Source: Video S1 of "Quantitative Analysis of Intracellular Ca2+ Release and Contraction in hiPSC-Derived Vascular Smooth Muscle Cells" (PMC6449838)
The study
The authors differentiate human induced pluripotent stem cells through neural crest cells into vascular smooth muscle cells (NC-SMCs) using several protocols. They develop automated image analysis to measure calcium and contraction in many individual cells, and compare the cells with primary human brain vascular pericytes and smooth muscle cells.

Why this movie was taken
It illustrates the calcium assay, which combines microfluidics with live imaging. NC-SMCs are loaded with Fluo-4 (green, brighter when intracellular calcium rises), and one field holds hundreds of cells. In the assay, medium without drug is given first as a control, followed by medium with a vasoconstrictor. The paper uses endothelin-I and, in some experiments, carbachol or angiotensin II; which drug, differentiation protocol and stem cell line this movie shows is not stated. Single panel; no clock is printed, and frame interval and scale are not given.

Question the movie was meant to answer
Does intracellular calcium change over the recording, when, in which cells, and do individual cells behave alike?

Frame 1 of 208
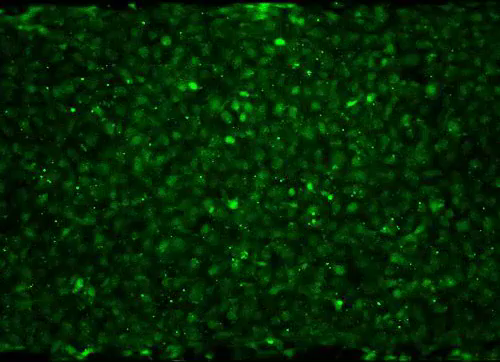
Hundreds of smooth muscle cells, derived from stem cells through neural crest, line the floor of a microfluidic channel as a near-continuous sheet between its two walls. In smooth muscle generally, cytosolic calcium is held near 100 nM by pumps that return it to the sarcoplasmic reticulum or expel it. Vasoconstrictors such as endothelin-I act on Gq-coupled receptors; phospholipase C then makes IP3, which opens the reticulum's release channels, and entry across the plasma membrane can prolong the rise. Calcium-calmodulin activates myosin light chain kinase, and the cell contracts. The assay asks whether these cells have that pathway working, and how uniformly, by passing control medium and then drug over them.

Most cells now look to be at rest: Fluo-4 is dim across the sheet, strongest in rounded patches that are probably nuclei and the thick cell bodies around them, while the thin spread margins hardly show. A few scattered cells are much brighter. They could be firing spontaneously, but they could also be rounded, damaged or heavily loaded with dye, because Fluo-4 reports at one wavelength and a single frame cannot separate calcium from dye content or thickness. Each cell's change from its own baseline will be the useful measure.

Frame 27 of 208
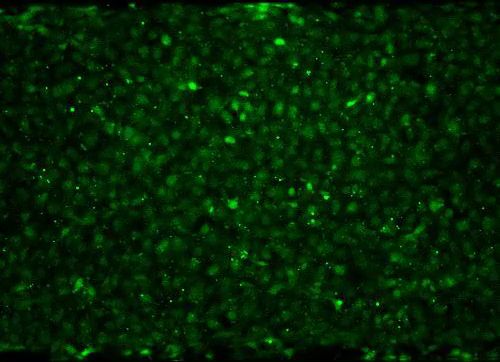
The sheet stays at rest over this interval: no wave or joint calcium rise crosses it, so there is no sign yet that a vasoconstrictor has engaged the IP3 pathway. Fluo-4 instead fades by about a tenth across most cells, but the fade is over by about frame 15 and the cells then hold steady. Bleaching or steady dye leak should have continued, and specks of debris do not fade with the cells. Recovery from an earlier disturbance, such as the start of flow, or washing away of stray dye therefore fits at least as well.

The scattered bright cells stay bright and keep their shape, which weakens the idea that they were caught in brief spontaneous spikes. Heavy dye loading, rounding or a lasting calcium elevation fits better. In the last frame a soft, brighter patch appears left of the central cluster of brighter cells, absent one frame earlier. It could be a spontaneous release from stores or dye-bearing material drifting past in the medium, and one frame cannot tell these apart. Its neighbors do not follow.

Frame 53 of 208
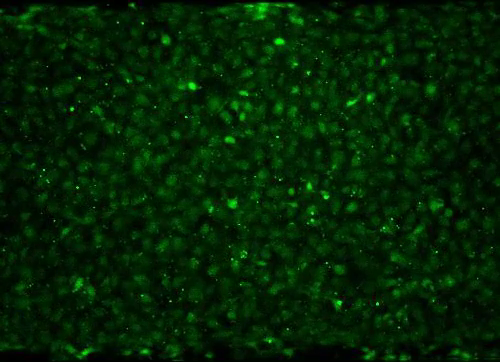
The sheet remains at rest, with no joint calcium rise or spreading wave. That fits cells still in control medium, or drug that has not yet reached them, though the movie does not mark when the medium changes. Release and entry of calcium appear to stay balanced by pumping and extrusion in almost every cell.

The brighter patch left of the central cluster was not a calcium rise. One frame later it has moved on by two to three cell widths, and in the next it is gone, so it was probably a loose, dye-bearing body carried over the sheet by flow. No cell gives a convincing spontaneous release in this interval.

Fluo-4 is now flat across the sheet, changing by less than one percent, so bleaching and dye loss are small at this rate of imaging. The persistently bright cells hold their brightness and shape, and no cell visibly shortens. This flat baseline should make a later drug response easy to recognise.

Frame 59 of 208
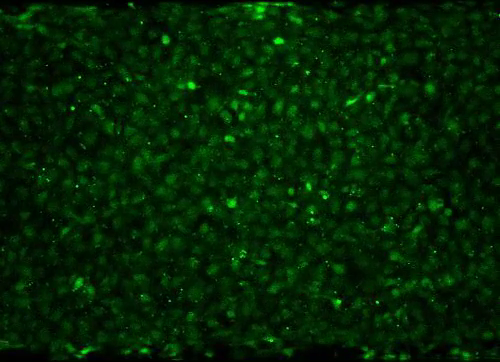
The sheet stays at rest through this interval, and its last frame brings a mechanical disturbance rather than a clear calcium response. The whole field jumps slightly and at once, by a small fraction of a cell width, where earlier movement had been only a slow creep. Thin cell margins seem to brighten because they have moved; allowing for the jump, no group of cells stands out with a rise of its own. Calcium release and entry still look balanced by clearance.

The clearest new feature is a slender streak just right of the paired bright cells in the upper right, absent one frame earlier. It could be a thin process filling with calcium, but it appears with the jump and is more likely material drifting in the medium.

A sudden jump of this kind would fit a medium switch or a change in flow, although the movie does not mark one, and it could also stimulate the cells mechanically. A true agonist response should appear in whole cells, strengthen and recruit more of them. The persistently bright cells do not brighten, and no contraction is evident.

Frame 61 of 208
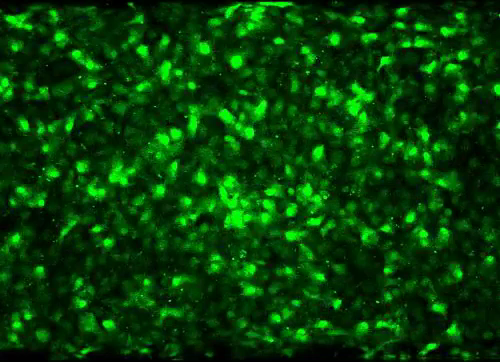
The smooth muscle cells now respond en masse: about 60 of some 530 cells that can be followed brighten first, and one frame later nearly half of them are bright across the whole channel. The vasoconstrictor has most likely arrived. So steep a rise fits IP3-triggered release from the sarcoplasmic reticulum, although Fluo-4 cannot separate release from entry. The rise begins one frame after the field jumped, so flow-induced stimulation at a medium switch remains possible.

No front sweeps along the channel. The first responders are, however, more frequent midway between the walls, about one cell in five against one in twelve nearer them. Faster flow in mid-channel may have delivered drug there slightly earlier. Even there, early responders sit among cells that light up later or stay dim, so each cell also seems to cross its own threshold, perhaps set by receptor number or store content. Early responders such as the elongated cell left of center stay bright, so their calcium outlasts one frame.

Several cells that were bright at rest, including the star-shaped cell near the center, rise too, so they are live and responsive; a few barely change. The earlier slender streak has gone, so it was probably drifting material. Contraction cannot be judged yet, because brightening changes apparent cell outlines.

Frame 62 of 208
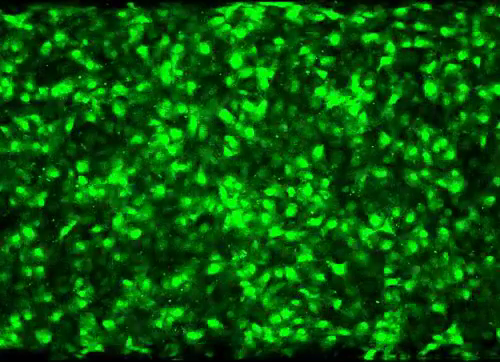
Recruitment continues: within one frame many more smooth muscle cells raise their calcium, while most earlier responders, including the slender cell at the lower left, stay bright. Release, probably with entry, still outpaces pumping and extrusion across the population. A broad cell in the upper left, faint one frame ago, now shines strongly, and a cell just below an already bright one left of center has joined it.

New responders appear along the whole channel, both beside active cells and away from them, with no advancing front. That favors agonist reaching all the cells and each crossing its threshold after its own delay, over a wave passed from cell to cell. Slow IP3 build-up could produce such delays, though local coupling within clusters remains possible.

Some cells stay dim, perhaps late or unresponsive. Straight-edged compression blocks, notably at the lower right, make one-frame onset differences there unreliable. No clear shortening is visible yet.

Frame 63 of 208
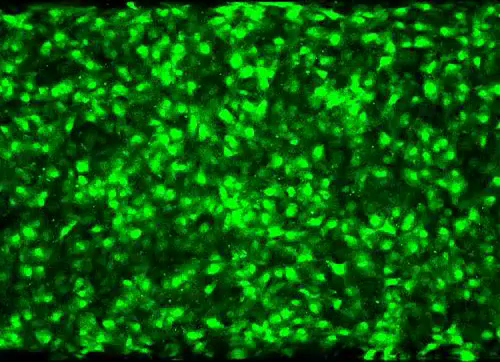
Late responders are still joining, but most of the bright population was already up one frame ago, so the steepest part of recruitment seems to be passing. A cell right of the slender upright cell left of center goes from faint to strong while that neighbor stays bright, and an isolated cell just above the middle of the channel lights up from near darkness. Others appear near both walls. Onsets both beside active cells and apart from them still fit each cell crossing its own IP3 threshold, with coupling possible only locally.

Most early responders hold their brightness, so calcium release and entry still match or exceed clearance. Many look near saturation, which would hide further rises or the start of a decline. A few small cells left of the central cluster dim slightly, perhaps as pumps begin refilling their stores, but one frame cannot establish recovery. Fluo-4 also rises faintly between the bright bodies, probably in thin spread cytoplasm. No cell clearly shortens.

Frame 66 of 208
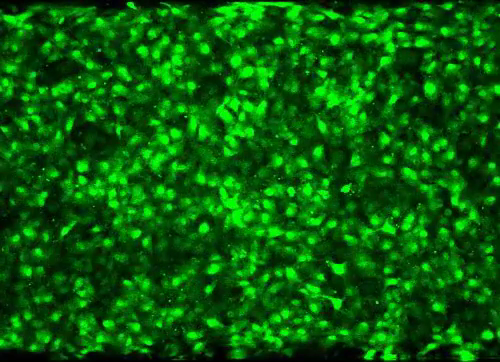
The population is now near the top of its calcium response and its cells are falling out of step: late starters are still rising while some early responders have begun to dim. Several of the late cells are spindle-shaped or angular. One right of center goes from dark to strong in the last two frames, another below it fills with Fluo-4 signal out into a thin process, and a slender one lights up at the edge of the dark patch in the left half. They may carry fewer receptors, build IP3 more slowly or be another cell subtype; the movie cannot tell which.

Meanwhile many rounded cells, notably near the left end and in the upper central cluster, lose some brightness without returning to rest. Pumping and extrusion have probably begun to outpace a waning release there, supporting the hint of recovery in the last note, though compression refreshing the image blurs exact timing. Most cells stay well above baseline, and no clear shortening is visible.

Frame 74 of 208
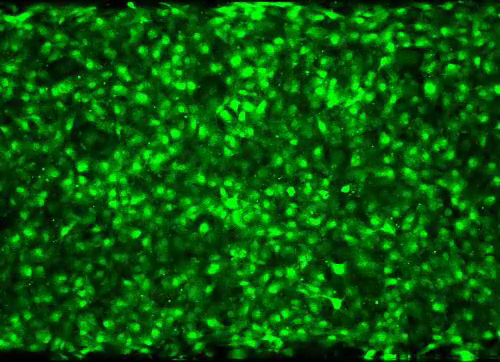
Clearance of calcium now outpaces release and entry across most of the population. Many rounded smooth muscle cells lose brightness progressively through the interval, which confirms the recovery suspected in the last note. The fall is far slower than the rise: recruitment took a few frames, yet after eight more most cells remain above rest. Pumps into the reticulum and extrusion at the plasma membrane are probably working against residual IP3-driven release or continued entry. Bleaching contributes little, since the baseline drift was much slower.

The cells do not recover together. The slender late starter beside the dark patch in the left half fades, while the angular late cell right of center and the process-bearing cell below it stay strong, though saturation may hide an early decline. In the upper left, one cell brightens as its neighbors dim, so a few onsets still trail the main response. No recovery front crosses the channel, and no clear shortening is visible.

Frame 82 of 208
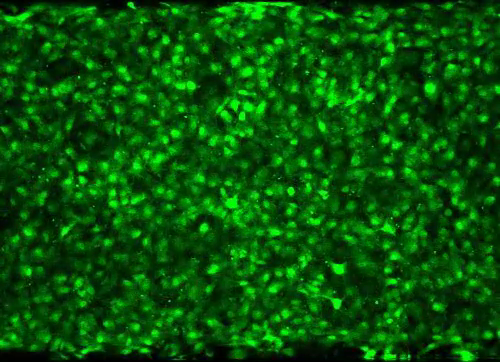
The sheet now clears calcium faster than in the last interval: the late cells have stopped rising, so most of the population falls together, by smooth decline rather than abrupt drops. About 85 percent of the cells dim, yet the typical cell still keeps about two thirds of its rise. So slow a fall suggests pumping and extrusion are working against a persisting source, probably residual IP3-driven release or store-operated entry while the drug remains. Fluo-4 alone cannot tell which, and slow unbinding of the drug from its receptors would look similar.

Recovery remains uneven between neighbors. Around the star-shaped cell near the center, the surrounding cells fade while that cell stays bright. The small, compact late starter to its right, which lit up last, now loses much of its signal, so a late start does not guarantee a long response. The upper central cluster, the body of the process-bearing cell and the angular cell just above it hold strong, either through sustained calcium or because saturation and dye load mask a decline. A slender cell in the upper right brightens modestly against the trend, perhaps a second rise. Cell positions and outlines barely change, so contraction is still not evident.

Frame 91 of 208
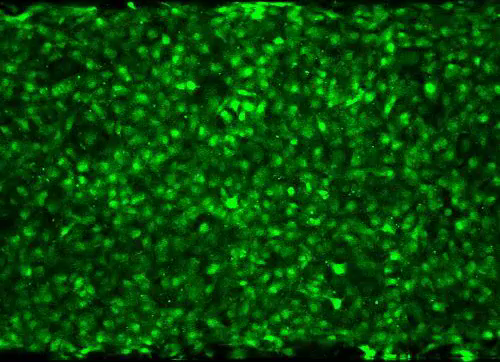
Most smooth muscle cells continue to lower their calcium at much the same pace, and many rounded bodies are visibly dimmer than in the last note, including the solitary cell in a dark surround just below the star-shaped cell. Nearly nine in ten cells fall, and the typical cell keeps a little over half of its rise. Pumping and extrusion still outpace release and entry, with no sign of a second shared rise. The decline is spread over the whole interval; a slightly larger step in the final frame coincides with a refresh of the compressed image and need not be a synchronized drop in calcium.

Recovery stays uneven. The star-shaped cell, the angular cell above the process-bearing cell and much of the upper central cluster remain strong, and the slender upper-right cell has only begun to fade. The process-bearing cell dims along its thin extension while its body stays bright. The extension may clear calcium faster because it has more membrane per volume, or saturation may hide a decline in the thick body. The cells largely keep their outlines, so contraction is still not evident.

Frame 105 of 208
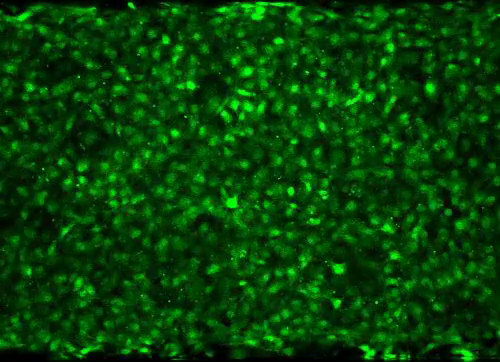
Most smooth muscle cells continue toward rest, though the typical cell is still more than twice as bright as before the response, and several that had held out now join the decline. The slender upper-right cell dims, as does the body of the process-bearing cell, so its earlier brightness was probably a delayed recovery, perhaps masked by saturation, rather than a permanent plateau. The solitary cell below the star-shaped cell has also lost much of its signal.

Against this decline, the first isolated events appear. One cell just below and to the right of the upper central cluster rises sharply from near the level of its surroundings and is back there within about ten frames. A second, near the left end of the channel, pulses from a half-recovered level and then falls steeply. Both clear calcium much faster than the population did after the main response, which suggests a brief release from a partly refilled store under lingering IP3, although a short burst of entry is possible. Their neighbors do not follow, arguging against strong coupling there, and a single pulse in each cell does not establish oscillation.

The star-shaped cell and much of the upper cluster remain bright. No contraction is evident.

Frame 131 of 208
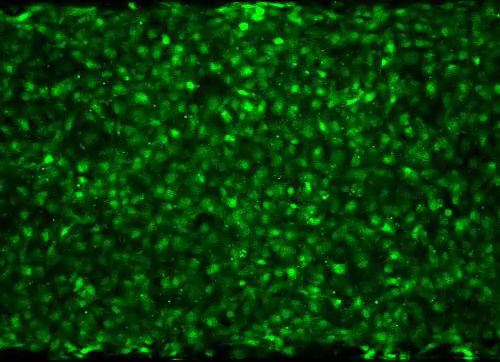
The shared recovery stops well short of rest, and single-cell activity takes over. Most smooth muscle cells dim until about frame 118 and then level off at roughly twice their resting Fluo-4 signal. Sustained entry or continued low-level release, balanced by clearance, could hold such a plateau; some of the excess may be glow from neighbors. Two holdouts clear their calcium: the star-shaped cell fades to near its neighbors' level, and the upper central cluster weakens, so much of their sustained brightness was calcium, not just dye load.

Meanwhile dozens of scattered cells rise at separate times. The cell near the left end that pulsed around frame 99 pulses again at 118, the first clear repeat, probably a release from a refilled store. Several in the upper left brighten near the end and begin to fade within a few frames. Another left-end cell, which hardly joined the main response, brightens in a single frame and stays bright for the rest of the interval; it may be a very late responder with sustained entry, or a dye-filled cell that settled there. Most neighbors do not follow.

A bright round body travels rightward along the upper wall and then stops, probably a detached, dye-filled cell carried by flow; it is not a calcium wave. No contraction is evident.

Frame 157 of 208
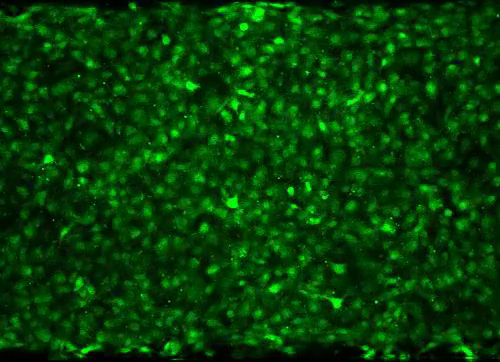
Many individual smooth muscle cells now release calcium, or let it in, again, while the population as a whole holds level at about twice its resting signal. Roughly a hundred of some 530 cells rise and fall at separate times. The solitary cell in its dark surround brightens first and then partly fades. The star-shaped cell above it follows and stays bright to the end. Later the process-bearing cell lights up again, body and thin extension, then begins to dim. All three took part in the main response, so their stores have probably refilled and lingering IP3 can still open release channels.

The pulsing cell near the left end fires twice more, around frames 132 and 151, making four pulses about 14 to 19 frames apart: this cell oscillates. The other left-end cell partly recovers and rises a second time in the same place, which favors calcium over a settled cell. In intact arteries, such asynchronous calcium cycles in separate cells add up to a steady average [PMC3567057], which may help explain the level plateau here.

Most risers act alone, but below the dark patch in the left half one cell brightens and its touching neighbor follows within a few frames, and two cells in the upper central cluster rise together around frame 150. Local coupling is possible there, as is coincidence. Processes look sharper because Fluo-4 fills them, so contraction remains unproven.

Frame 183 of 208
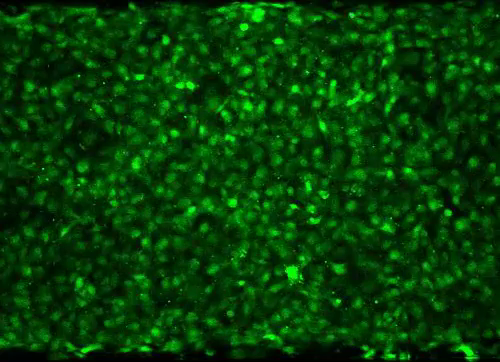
The second round of calcium rises is ending in some smooth muscle cells as others begin, so the sheet keeps signalling cell by cell without a new shared response. The process-bearing cell loses its extension's signal first and most of its body's by the end. The star-shaped cell dims more slowly into a compact spot; its points may vanish because Fluo-4 falls in thin cytoplasm, so this is not proof of contraction. The oscillating cell near the left end pulses a fifth time, more weakly, around frame 170, as if its stores refill less or its IP3 is waning.

Between the star-shaped and process-bearing cells, another cell brightens over several frames and then stays strong for more than a dozen. It had risen in the main response and again, more briefly, around frame 131, so this is its third and longest rise. This fits sustained entry or repeated release outpacing clearance. A speckled fringe appears around it, either dye-filled fine processes or membrane blebs, so calcium overload from injury is also possible.

Left of the upper central cluster, a cell lights up against its persistently bright neighbor, while a slender cell right of that cluster rises late. Lingering IP3 acting on refilled stores probably still explains such scattered events. The typical cell holds its plateau at about twice the resting signal.

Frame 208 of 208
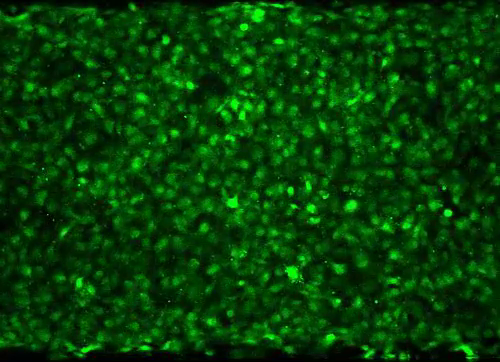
The sheet ends with its smooth muscle cells signalling one by one, without a second shared response, on a plateau still about twice the resting signal. The star-shaped cell brightens again midway and stays bright, its third rise counting the main response. Its points return with Fluo-4, so their earlier loss reflected dimming, not contraction. Better evidence for regular cycling comes from a cell close above the speckle-fringed cell, which pulses around frame 198 after similar pulses near 133 and 162, and from one in the upper right that peaks near 200 after 123 and 162. Periods differ between cells, so each probably runs its own cycle of release and store refilling.

A cell near the lower left rises quickly, then clears over more than a dozen frames. The responder left of the upper central cluster and the slender cell to the cluster's right also recover. Late on, the two cells within that cluster that rose together around frame 150 do so again, which strengthens the case for local coupling or a shared stimulus there. The speckle-fringed cell stays strong throughout, making sustained entry or injury-related overload more likely than a brief release.

Overall, the presumed vasoconstrictor drove a nearly simultaneous rise, but recovery and later activity differ cell by cell; no clear contraction is visible.

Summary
In smooth muscle, vasoconstrictors acting through Gq-coupled receptors generate IP3, which releases calcium from the sarcoplasmic reticulum. Entry can prolong the rise, and pumps and extrusion end it. In this movie the sheet of NC-SMCs stayed at rest through frame 59; Fluo-4 faded by about a tenth in the first 15 frames, then was flat. The field jumped slightly at frame 59, perhaps at the medium switch. Calcium then rose in about 60 of some 530 measured cells at frame 60, nearly half by 61 and over three quarters by 62, with no front along the channel but a slight lead midway between the walls. Late cells joined through about frame 66. Drug arrival and IP3-triggered release are the likely cause, but the switch is unmarked and Fluo-4 cannot separate release from entry. Clearance was much slower: the typical cell lost half its rise by about frame 95. Recovery stopped near frame 118 at about twice the resting signal and stayed there to the end. Meanwhile at least 200 cells gave separate later rises, some repeatedly. No clear contraction was visible, though brightness changes make outlines a poor measure of it.

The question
Calcium does change: a flat baseline to frame 59, a steep rise in most cells at 60–66, then slow, incomplete recovery to a plateau. Frames 1, 61 and 74 show the rise clearly; 105 and 208 show the recovery. Cells do not behave alike. They share a narrow onset window, and touching cells start hardly more alike than chance, but cells differ in delay, duration and later activity, as frames 61–66 and 131–208 show. The movie therefore answers when calcium changes and whether cells differ clearly, but which cells respond only partly. Saturation, compression, glow from neighbors and uneven dye loading prevent reliable counts of non-responders or amplitudes. The drug's identity, real time, and whether flow itself contributed remain unanswered.

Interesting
First, some cells oscillate after the main response. One near the left end pulsed five times, 14–19 frames apart (frames 99–170); others repeated every 30–40 frames, and only one possible event was found at rest. Lingering IP3 acting on refilling stores could cause this; asynchronous cycles of this kind are known in arterial smooth muscle [PMC3567057]. The repeats are fairly certain, the mechanism is not. Drug washout, calcium-free medium or an IP3-receptor blocker would test it.

Second, about four in five measured cells ended more than half again as bright as at rest. Debris specks did not brighten, so a focus or brightness change is an unlikely cause. Sustained entry, or the sum of many unsynchronized pulses, could hold calcium up. Confidence is fairly high for the plateau and low for its cause. A ratiometric dye, a vehicle-only flow control and store-operated channel blockers would separate these.

Third, one left-end cell hardly joined the main response, then rose abruptly near frame 114 and again near 152. It may have a much higher threshold, or be a dye-filled cell that settled there. Confidence is low. Staining the same cells for smooth muscle markers and receptors after imaging, and repeating the drug pulse, would test whether such late cells form a distinct group.

